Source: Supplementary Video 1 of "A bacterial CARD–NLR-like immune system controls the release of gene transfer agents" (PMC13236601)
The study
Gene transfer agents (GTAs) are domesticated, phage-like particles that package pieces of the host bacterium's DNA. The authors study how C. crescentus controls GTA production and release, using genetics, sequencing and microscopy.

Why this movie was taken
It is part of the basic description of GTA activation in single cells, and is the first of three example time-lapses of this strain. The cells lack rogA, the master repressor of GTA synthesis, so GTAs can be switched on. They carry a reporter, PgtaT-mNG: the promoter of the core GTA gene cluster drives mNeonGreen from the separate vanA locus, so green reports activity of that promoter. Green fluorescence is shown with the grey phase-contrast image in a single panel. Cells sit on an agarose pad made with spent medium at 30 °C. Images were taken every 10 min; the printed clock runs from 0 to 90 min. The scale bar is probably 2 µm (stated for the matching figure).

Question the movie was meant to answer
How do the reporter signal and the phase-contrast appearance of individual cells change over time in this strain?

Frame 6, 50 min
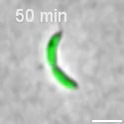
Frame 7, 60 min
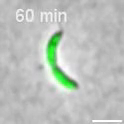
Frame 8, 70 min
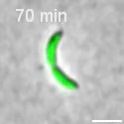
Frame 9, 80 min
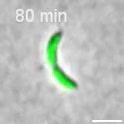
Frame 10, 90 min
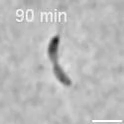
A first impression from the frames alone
The reporter-positive cell empties abruptly within one 10-min interval, after at least 80 min of promoter output with an intact body. Seen: mNeonGreen is bright in both halves at 80 min and undetectable at 90 min, while the body pales and most of the phase halo disappears. Bleaching or promoter shut-off would not remove phase density, so escape of cytoplasm is the best reading. Known: GTA production in C. crescentus cultures is linked to lysis, and no homologues of known holins or endolysins were found among the induced genes. Inference: the long, quiet build-up followed by rapid loss suggests a threshold or timed release step rather than gradual poisoning by the GTA programme. In companion recordings, cells lacking lypABC fire the promoter but do not empty this way.

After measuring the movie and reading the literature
GTA-making cell empties suddenly, leaving a ghost
A bacterium that has been switching on its gene-transfer genes for over an hour loses its fluorescent signal and about half its optical density between two pictures taken 10 minutes apart, which is the cell lysis that the source paper itself reports for this very cell.

Two tests the first reader asked for could not be run: no reporter-negative cell is followed to lysis here, and 10-min sampling cannot resolve rupture. Its threshold or timed-release idea is therefore untested.

The observation itself is real. In the main cell green rises from 0 to 80 min and is below display black at 90 min. In the same interval the body loses 48% of its integrated phase density and the halo nearly vanishes, while the background hardly changes. A thin, curved ghost with some dark material remains. Bleaching, promoter shut-off or a focus fault would not do this.

It repeats in 3 of 3 cells in the two other rogA-null movies, at 110-130, 80-90 and 110-120 min. In video 3 one cell loses its signal while its neighbour stays bright in the same frame. Not all are one-step: in video 2 the reporter is almost gone at 120 min but density only partly, and the ghost appears at 130 min. In the lypABC-null movies 0 of 3 cells become ghosts in 840 min; they switch on the reporter, fade slowly and later gain propidium iodide signal.

The best reading is LypABC-dependent lysis after GTA activation. The movies show the sequence and its absence without lypABC; causation rests on the paper's genetics, in which ghosts vanish without the GTA cluster or lypABC. Four example cells, one already green at time zero, cannot tell a timer from a random hazard. 'Rather than gradual poisoning' is not safe either, because lypABC-null cells also contract and stop enlarging.

The paper reports the event explicitly: death within ~90 min, loss of signal, pole contraction and ghost transition within ~10 min. Fig. 1e is this very cell and Extended Data Fig. 1 shows the companions. Earlier work had GTA-linked lysis in bulk and the lack of holin/endolysin homologues.

One detail is left. In 2 of 4 lysing cells, both in video 3, the body shrinks 11-15% before the green is lost; in the main cell and video 2 the dip is near noise. A 13-17% shrinkage occurs in 3 of 3 lypABC-null cells without emptying. Against a clean two-step order, much of the area loss in all 4 lysing cells coincides with reporter loss, and phase density already drops somewhat at contraction. The paper mentions contraction in both strains, so only the order could be new. Faster imaging with a membrane readout in both strains would test it.

Verdict: confirmed, ordinary within this paper, and already published with it.

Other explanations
(1) Photobleaching or promoter shut-off: cannot remove phase density or halo; in 3/3 lypABC-null cells green fades over hundreds of minutes with the phase-dark body kept. <0.02.
(2) Focus, illumination or splice fault: background little changed; in video 3 one cell loses signal while its neighbour in the same frame stays bright; the paper's separate phase and mNG panels agree. <0.02.
(3) Slow leakage before 90 min: summed green is nearly flat before zero (83.0k to 81.6k), though clipping could hide a small loss. Fast leak versus rupture inside the interval: cannot tell, and video 2 shows an intermediate.
(4) Death unrelated to GTA (pad stress, phototoxicity): the paper's controls without the GTA cluster do not form ghosts. 0.03. The refuting test, lysis of reporter-negative cells, cannot be run: no reporter-negative cell is tracked in these movies.
(5) Timer or threshold versus random hazard: undecided; needs many cells and uncensored onsets.

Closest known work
Nearest: PMC13236601 (source, opened): same cell, same event, same reading; nothing of the main finding is left as new. PMC9632790 (opened): C. crescentus GTA induction causes loss of viability, protein release and propidium iodide staining, and no holin/endolysin homologues; not the single-cell reporter-to-ghost sequence. PMC3423380 (opened): R. capsulatus GTA promoter-mCherry in a subpopulation, lysis inferred from enzyme release; different species, snapshots and flow cytometry. PMC10865782 (opened, passages): lambda holin lysis, polar blowout leaving rod-shaped ghosts, loss of proton-motive force ~19 s before lysis; different machinery and time scale. PMC11150451: abstract opening only.

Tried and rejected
Threshold or timer: 4 cells, one left-censored, with per-movie display scaling; neither delay spread nor reporter level at lysis can be compared. Reporter plateau as promoter shut-off: clipping in the main movie, and growth arrest, maturation or bleaching are alternatives; not claimed. Contraction before loss in 4/4: narrowed to 2/4 clear after comparing with frame-to-frame changes. Video 3 at 60 min: both cells look paler together (0.285 to 0.344 and a matching change in the other), likely a focus change, so not used. The 'bgSD' focus proxy in a check is unusable for video 3 and video 5, because its window includes a cell or the black border. The 0.45 threshold was discarded because the mask splits at the constriction.

